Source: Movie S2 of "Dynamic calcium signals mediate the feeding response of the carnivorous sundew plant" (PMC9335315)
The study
The authors made transgenic sundew plants carrying a calcium reporter and imaged leaves given prey, touch or chemical stimuli, to examine calcium in the plant's feeding behaviour.

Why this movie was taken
It is the example of a whole-leaf view with live prey. The plant expresses GCaMP3 (driven by a 2x35S promoter), which reports cytoplasmic calcium and is brighter when calcium rises. A live adult-type prey insect, a Drosophila melanogaster fly, is fed to the leaf; the reporter is in the plant, so brightness of the fly itself is not a reporter signal. The leaf's upper surface bears hairs called tentacles, most with a glandular tip. Single panel, fluorescence dissecting microscope, shown in a blue-green-yellow colour scale (darker to brighter, apparently; no key is given). The first frame has no fly and no clock; a min:s clock is printed later, reading 29:52 in the last frame. In the matching figure, 00:00 is when the fly is added. The frame interval is not stated. Scale bar 1 mm.

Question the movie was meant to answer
Does the reporter signal in the leaf change when a live fly is placed on it, and if so where, when and for how long?

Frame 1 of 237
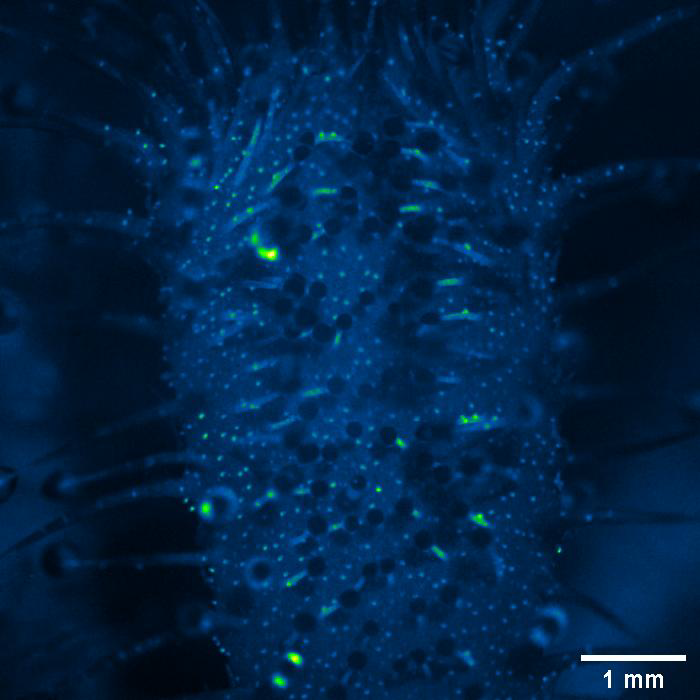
This sundew leaf is a trap that senses, catches and digests prey. Its upper surface carries stalked tentacles, short toward the centre and long at the margin, most ending in a gland that secretes sticky mucilage and, after capture, digestive enzymes. In sundews generally, a struggling insect deflects the tentacle heads and triggers electrical signals that run down the stalks. The tentacles then bend inward, and later the blade may curl, while prey-derived chemicals sustain the response and jasmonate signalling promotes enzyme production. Calcium is a plausible link between these steps, and GCaMP3 lets the authors see whether, where and for how long cytoplasmic calcium rises once a live fly arrives.

The leaf is now at rest, before feeding: no prey is present, and the marginal tentacles are splayed outward, as in an open trap. GCaMP3 signal is low across the blade, with no patch or wave standing out. The gland heads appear as dark discs, probably because their pigment absorbs the fluorescence, so calcium inside them may be hard to read. The many small points on blade and stalks are probably tiny sessile glands. Some short stalks and a few spots are brighter, but a single frame cannot separate raised calcium from dense reporter, overlapping tissue or autofluorescence. This is the baseline for later change.

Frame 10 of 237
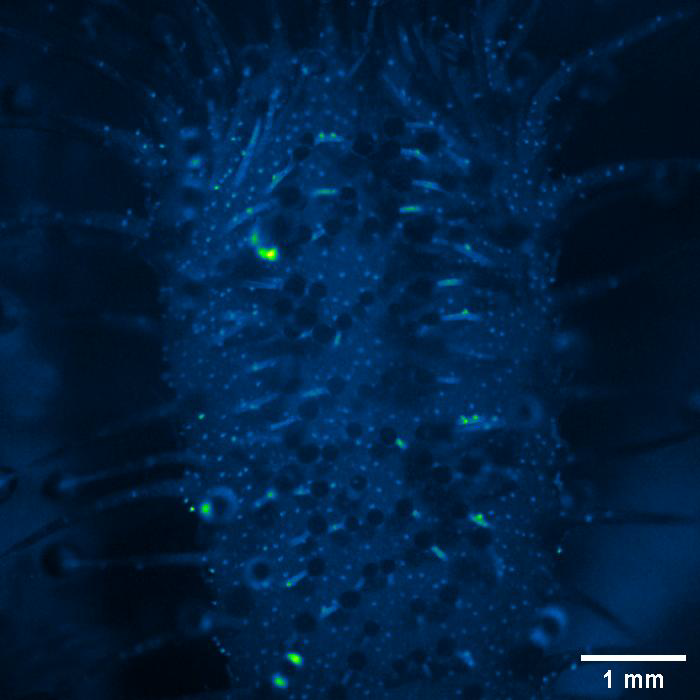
The unfed leaf stays at rest, but its starting calcium level may not have been fully settled. GCaMP3 signal drifts down gradually in many of the small points thought to be sessile glands, most clearly along one side of the blade, and in several short tentacle stalks, while the blade between them dims by about a tenth. One bright point near the midline fades almost completely, whereas one at the leaf edge becomes somewhat brighter.

Uneven fading fits small groups of cells pumping calcium back out of the cytoplasm after handling or the onset of excitation light, but bleaching of reporter or autofluorescence could contribute, and nothing here separates them. Even the bright crescent beside a gland head toward the tip loses nearly a fifth of its brightness, so the drift is general rather than confined to a few active cells.

No fly is present, no wave crosses the blade and no tentacle bends. A prey response must therefore stand out as a rise against this slow decline.

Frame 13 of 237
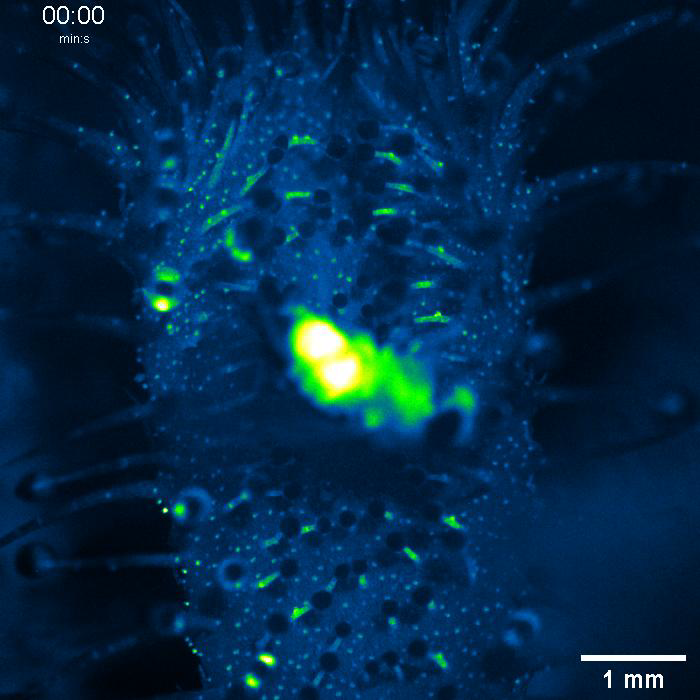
The trap has just received its prey, and its tentacles have not yet bent. The fly lies across mid-blade, and its intense glow is most likely its own autofluorescence, so it says nothing about leaf calcium. The dim tissue around it is probably covered or shaded by its body and wings, hiding the cells most directly stimulated.

GCaMP3 signal is higher in many short tentacle stalks and presumed sessile glands, including some well away from the fly, near the leaf tip and at the other end. Calcium may have risen as the fly's placement jostled the leaf, but restarted illumination or altered focus could contribute, and the gap hides any spread. Because many small points are brighter again, irreversible bleaching alone becomes a weaker explanation for their earlier fading. The new bright pair at one margin flanks a dark disc, probably a gland head, where mucilage may be redirecting light. A prey-specific response is not yet established.

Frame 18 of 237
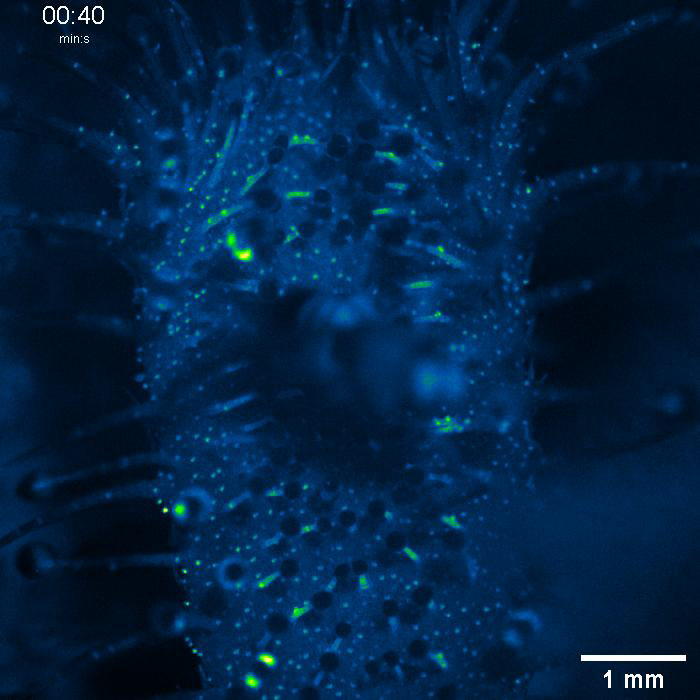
The fly is alive and struggling, giving the trap repeated mechanical stimulation, but no wave or broad rise in leaf calcium is visible in the first 40 s. It pivots by 0:16 and shifts further. By 0:40 its intense glow has gone while a dim, blurred body still covers mid-blade, so it has probably rolled to show a less autofluorescent side. Bright short stalks appear and disappear beside it as its body moves, which fits uncovering and covering better than calcium switching on and off.

The marginal pair fades sharply within 8 s and is gone by 0:16. A brief local calcium rise or changing light in mucilage could explain this. The crescent beside a dark gland head toward the leaf tip dims at 0:08 and is bright again from 0:16, but it was just as bright before feeding, so it is no evidence of a response to the fly.

Elsewhere the higher GCaMP3 signal seen as the fly landed subsides: toward the leaf base the area of bright spots falls by about a fifth, as after a brief disturbance, and the marginal tentacles do not bend. Touch alone has not yet produced a clear leaf-wide response, though the cells under the fly are hidden.

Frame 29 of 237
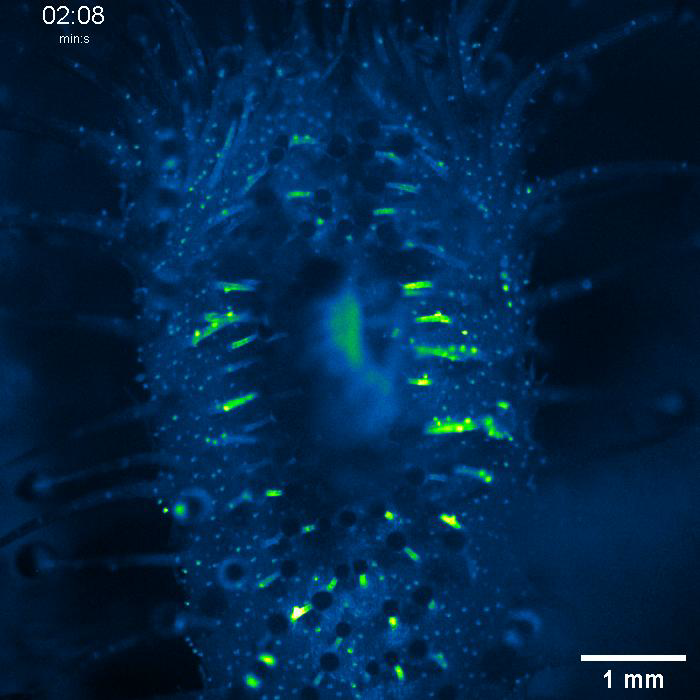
Calcium now rises in individual tentacle stalks and begins to spread from them into the blade, the first convincing response. By 0:56, GCaMP3 brightens in one stalk on each side of the fly; others follow separately. One flanking stalk brightens by 1:36 and fades within 16 s, while another dims at 1:52 and recovers by 2:08, although passing shade could contribute.

At almost the same time, several short stalks near the midline toward the leaf base, 1–2 mm beyond the fly's visible body, brighten from about 0:50 and peak near 1:20–1:30. How they were reached is hidden; a leg, a shaken blade or a relayed signal are all possible.

From 1:12 a faint ring of signal leaves the base of these stalks and expands through the blade at 2–3 µm per second, reaching about a quarter of a millimetre by 2:08–2:16. Calcium is therefore probably passed slowly from cell to cell. In sundews, action potentials reach the stalk base but are not reported to enter the blade [PMC10181276], so this slow spread may be how a tentacle informs its neighbours.

Tip-side stalks mostly stay level or dim, and the crescent there vanishes as the fly shades it. Marginal tentacles remain unbent.

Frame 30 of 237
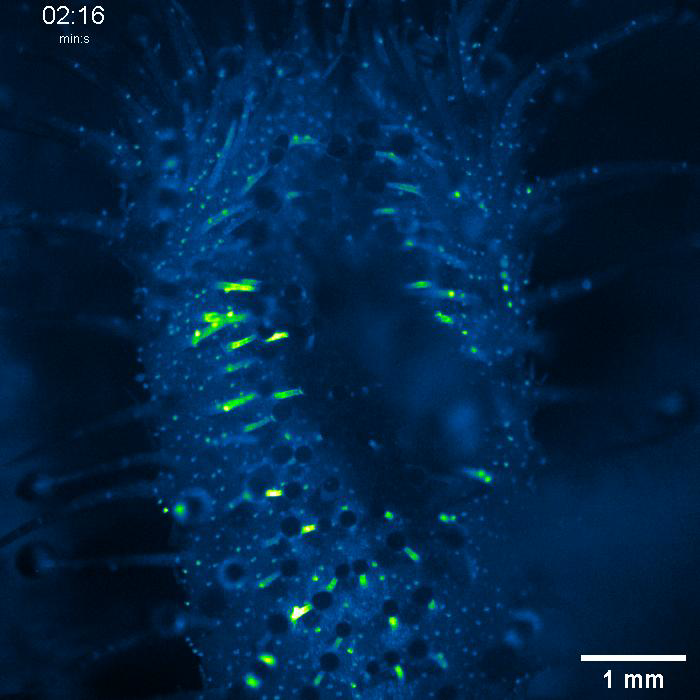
The fly's struggle has shifted toward one margin and the leaf base, and the tentacles it just left carry high calcium. Two stalks on the vacated side, hidden or barely visible at 2:08, now show strong GCaMP3 signal. Their calcium probably rose while the fly was pressing on or pulling them, though a rise on release is possible. This is the first look at directly contacted tentacles, and it fits local mechanical stimulation.

Neighbouring stalks already in view on that side also brighten within 8 s, as do two short ones toward the base. Less shade probably contributes, since the blade around some of them also lightens. On the opposite side, several bright stalks vanish beneath the fly, so their loss says nothing about calcium falling. One tip-side stalk dims without being clearly covered; recovery, tilting or shade could explain it.

Farther toward the base the slow rings of calcium keep widening around the midline stalks and begin to meet, while the first of those stalks are already fading behind them. Marginal tentacles remain unbent.

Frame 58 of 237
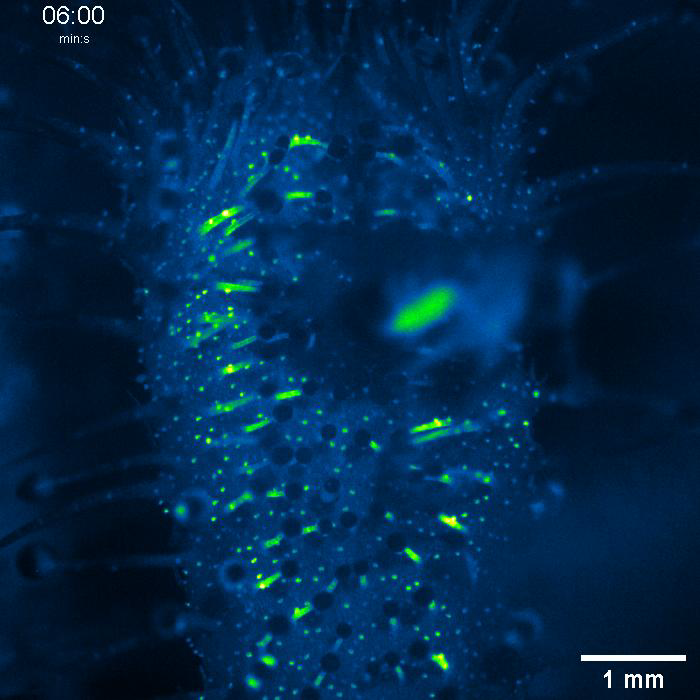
Calcium spreads through much of the trap as a slow front moving outward from the midline, recruiting stalks and presumed sessile glands as it arrives. Toward the leaf base the separate rings merge between 2:30 and 3:00; glands within about 0.3 mm of the midline peak near 2:50, those half a millimetre out near 3:10, and those farther out from 4:00 onward. That is about 3–4 µm per second. Many lie outside the fly's visible reach, so a relay through the blade explains their order better than tugging or shaking, which would act on all at once.

Stalks join in sequence too. Toward the tip, two near the fly brighten at 3:20–3:45, one farther tipward peaks near 5:00 and one nearer the margin by 5:20. Toward the base, stalks nearer the margins fire only at 3–5 min. Each then dims: one tip-side stalk has largely faded by 6:00, so calcium can recover within minutes even while prey remains.

The response toward the base is greatest at about 5:00, and the blade between hotspots is brighter by roughly a tenth. The fly's returning glow at 6:00 fits it rolling again. Marginal tentacles remain unbent.

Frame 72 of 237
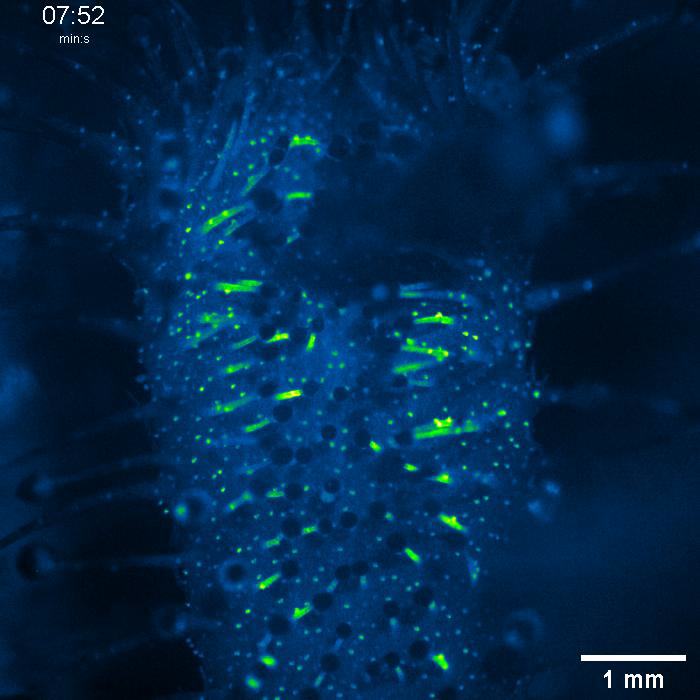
A marginal tentacle now shows a calcium signal of its own, while some short tentacles the fly has been lying on keep theirs high. At 7:28 the stalk of an outspread tentacle at the margin beside the fly brightens abruptly in GCaMP3, to nearly three times its earlier level above background within one 8 s step, strongest at its base. It settles to about one and a half times by 7:52. The stalk is not being uncovered and its neighbours do not change, so calcium probably rose inside it. In sundews, action potentials run from below the head to the stalk base and several are needed to start bending [PMC10181276]; this stalk has not yet moved.

The still-struggling fly rolls again by 6:16, then works toward the tip and one margin. Two stalks it uncovers are bright at 6:16, largely covered at 6:40 and bright again from 6:56, so contact probably raised their calcium out of view.

On the opposite flank and toward the base, stalks and presumed sessile glands are dimming from their earlier peak, the base-side area of bright spots by about a sixth. Meanwhile the slow outward front reaches the glands nearest the margins, which peak around 7:10.

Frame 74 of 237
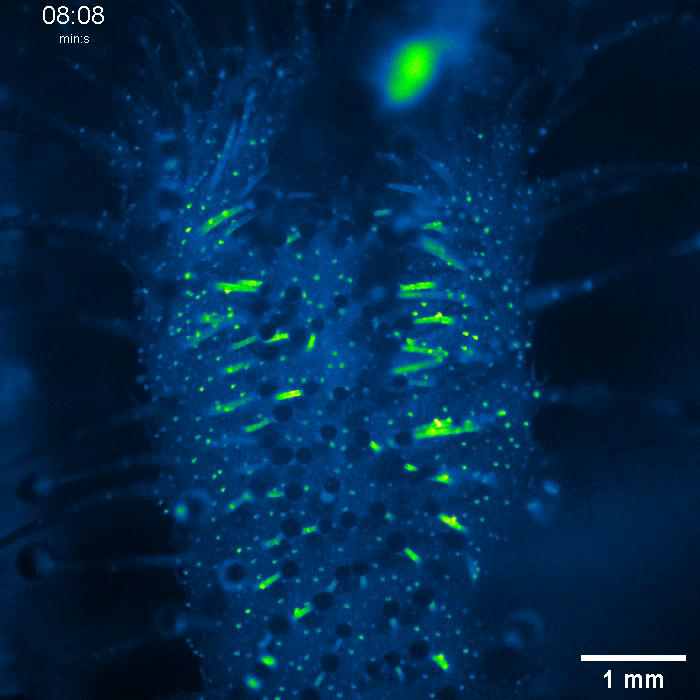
Prey contact is not raising calcium equally in every tentacle it reaches. By 8:08 the fly, still strong enough to turn and move farther toward the leaf tip, exposes much of the blade it had covered, and the stalks there differ sharply. One at the fly's edge, dim but already visible at 7:52, shows strong GCaMP3 signal by 8:00 and holds it; its near neighbour stays much dimmer, so lifted shade alone is unlikely to explain the difference. The next stalk toward the tip emerges moderately bright, while several beyond it are faint, though residual shade or defocus near the fly may dim these.

Probably each stalk responds to whether its own sticky head was caught and pulled, and how recently, rather than to being covered. The newly exposed mid-blade is not at rest: its epidermis and presumed sessile glands are clearly brighter than just before feeding, the blade by about 40%, so calcium probably rose there too while the fly hid it. Most stalks toward the base hold steady or dim slightly. The marginal tentacle that lit at 7:28 stays brighter than before, but no marginal tentacle has bent.

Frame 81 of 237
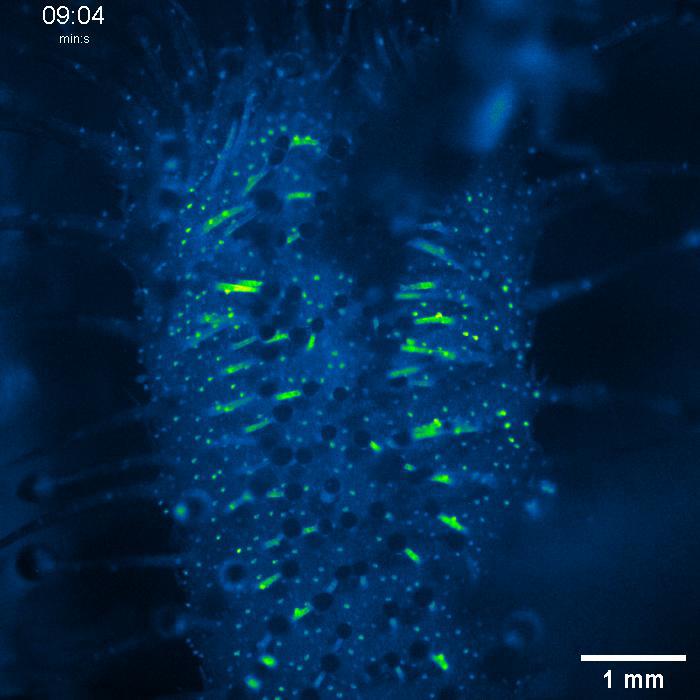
Tentacles along the fly's path now run through separate calcium rises and recoveries while the fly keeps working toward the tip-side margin. One already exposed stalk beside its earlier track brightens sharply in GCaMP3 by 8:24 and fades partly by 9:04. Its neighbour toward the base mostly declines over the same interval, and another stalk farther toward the base flares around 8:32 and settles. Because these stalks stay in view, covering cannot explain the pulses, though tugging could tilt them. Probably calcium enters briefly after a pull on the head or a relayed signal, and pumps then remove it.

Two tip-side stalks uncovered at 8:16 are already bright and remain so for about 50 s, so release from the fly does not end the response at once. Several presumed sessile glands near the margin on the fly's side also brighten by 8:48, well behind it, as expected where the slow outward spread arrives last. Toward the base the response is already waning, with about a third less bright area than at 5:00.

The marginal tentacle whose stalk lit at 7:28 begins to bend: from about 8:56 a small gland on its stalk, until then fixed, creeps toward the blade. Calcium therefore rose about a minute and a half before visible movement.

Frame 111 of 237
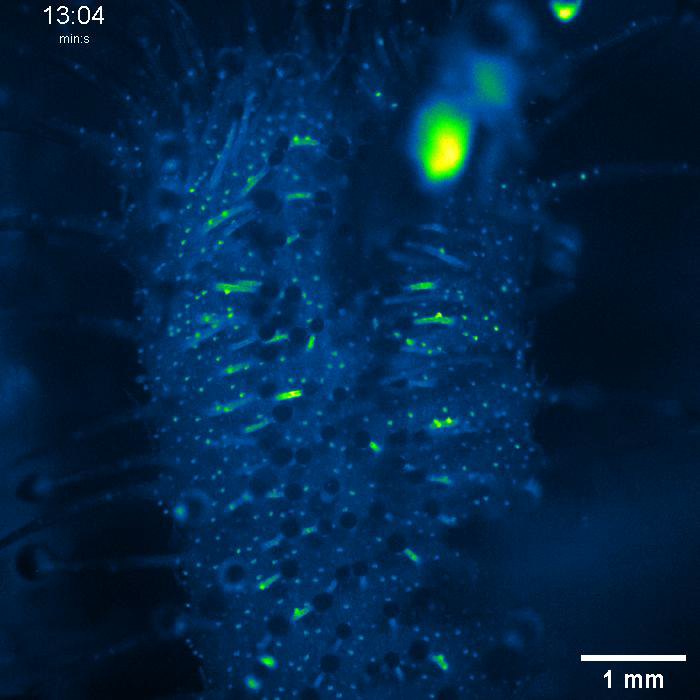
The trap shows its first marginal-tentacle bend while calcium recovers across the leaf. The tentacle that began to move at about 8:56 carries its head about 1.2 mm toward the blade by 13:04, roughly 5 µm per second as seen from above. It folds mainly near its base, as expected if cells on the outer side of the stalk expand more than those inside. A fly leg lies against its outer stalk at about 9:30–10:10 and near its head at 12:08 and 12:40, so the fly touches and may tug it. The head nevertheless advances steadily between these contacts, which favours active bending. GCaMP3 signal in its stalk, raised since 7:28, declines during the bend and is back near its earlier level by 11:30, before defocus hides it.

On the flank the fly crossed, several stalks still bright around 9:44–10:24 fade between 10:24 and 11:44, as do presumed sessile glands near the margin, and bright area halves over the interval. Tiny points on one stalk stay bright while its shaft dims, so shade alone is unlikely. The opposite flank loses about a quarter and the base about 40%, although one stalk near the midline brightens late, far from the fly. Bleaching may add to the general decline. Neighbouring marginal tentacles stay outspread.

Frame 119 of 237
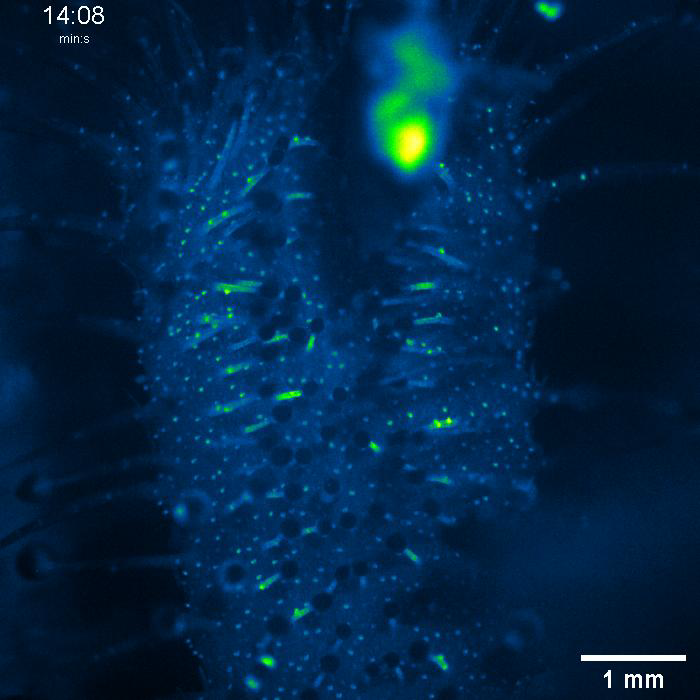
The bending tentacle brings its head to the leaf edge while calcium keeps falling slowly over the leaf. Between 13:04 and 14:08 its blurred head moves inward and sinks out of focus toward the blade, and the sharply bent stalk leaves an elbow carrying two small glands just outside the edge. Folding at the base continues after the fly has swung back toward the midline at the leaf tip, so active bending is likelier than a tug.

On the flank the fly crossed earlier, one stalk is bright until 14:00 and much dimmer at 14:08, but the blade around it darkens by about a sixth at the same moment. Something passing overhead, perhaps a leg or the folding tentacle, explains this as well as a drop in calcium. Presumed sessile glands just outside it had already faded more gradually. A tip-side stalk across the midline also dims at 14:08, but the fly is closer and may shade it.

Near the fly, a newly exposed stalk is mostly dim with one bright point, so recent covering does not predict high calcium. Toward the base and on the opposite flank most hotspots are still visible but about a tenth weaker, which pumping out of calcium or bleaching could cause. No wave is under way.

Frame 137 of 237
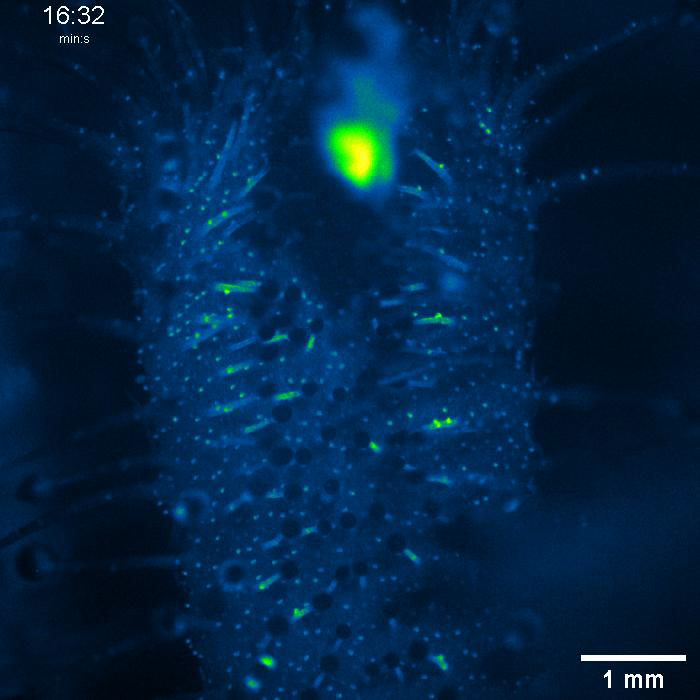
A marginal tentacle is now folding over the blade, which strengthens the earlier reading of active bending. Its blurred gland head travels from about the leaf edge to roughly 0.8 mm inside it by 16:32, while the elbow of its stalk, marked by two small glands, stays just outside the edge. It advances steadily while the fly swings toward the opposite flank, so a tug from the fly is less likely. Probably cells on the stalk's outer side are elongating faster than those inside.

Beneath its path, one stalk brightens in GCaMP3 by 14:32 and fades by 16:08. Two neighbours instead flicker from one frame to the next without settling, which fits the fly's legs or the folding tentacle passing over them better than calcium switching on and off; the one nearest the approaching head is dim by 16:32. Presumed sessile glands and stalks slightly farther toward the base fade earlier.

Distant hotspots weaken gradually, those toward the base losing about a fifth of their bright area, so the calcium response is subsiding over the leaf or the reporter is bleaching. No new wave starts, and other marginal tentacles show no clear inward bending.

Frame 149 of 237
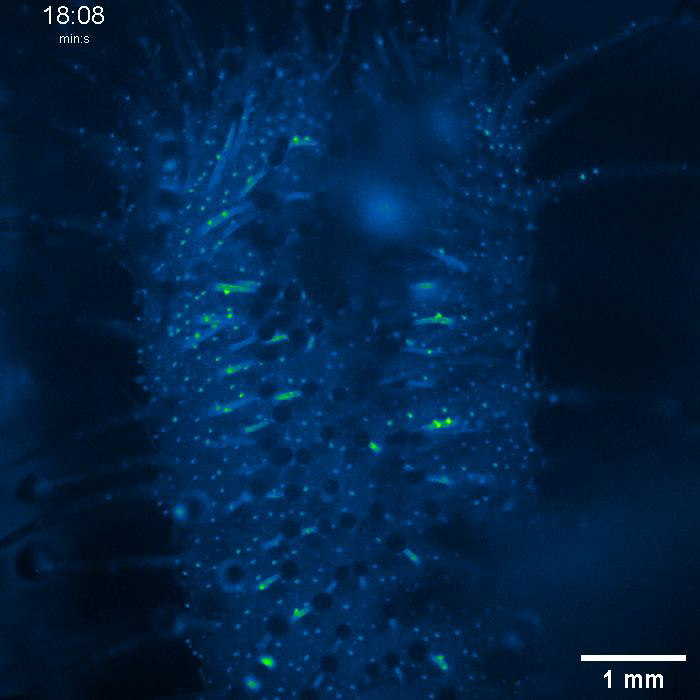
The trap is drawing its marginal tentacle farther over the blade, but more slowly, while calcium stays on a slow decline. The blurred structure taken as its gland head moves only about 0.25 mm toward the midline in 96 s, half its earlier pace. It keeps moving inward while the fly swings back and forth, which supports active bending over passive tugging. It now overlies a short stalk that looks brighter, though the overlapping light may explain that.

On the opposite flank, one short stalk near the midline is steady until 18:00 and slightly dimmer at 18:08, but the blade around it darkens too as the fly rolls, so shade is enough to explain it. Its neighbours hold their GCaMP3 signal.

Near the tip, a stalk uncovered at 16:48 and again at 18:08 shows bright points both times, consistent with sustained calcium beside the fly. The fly swings about one place, so mucilage may be restraining it. Distant hotspots dim only slightly, and no new wave appears.

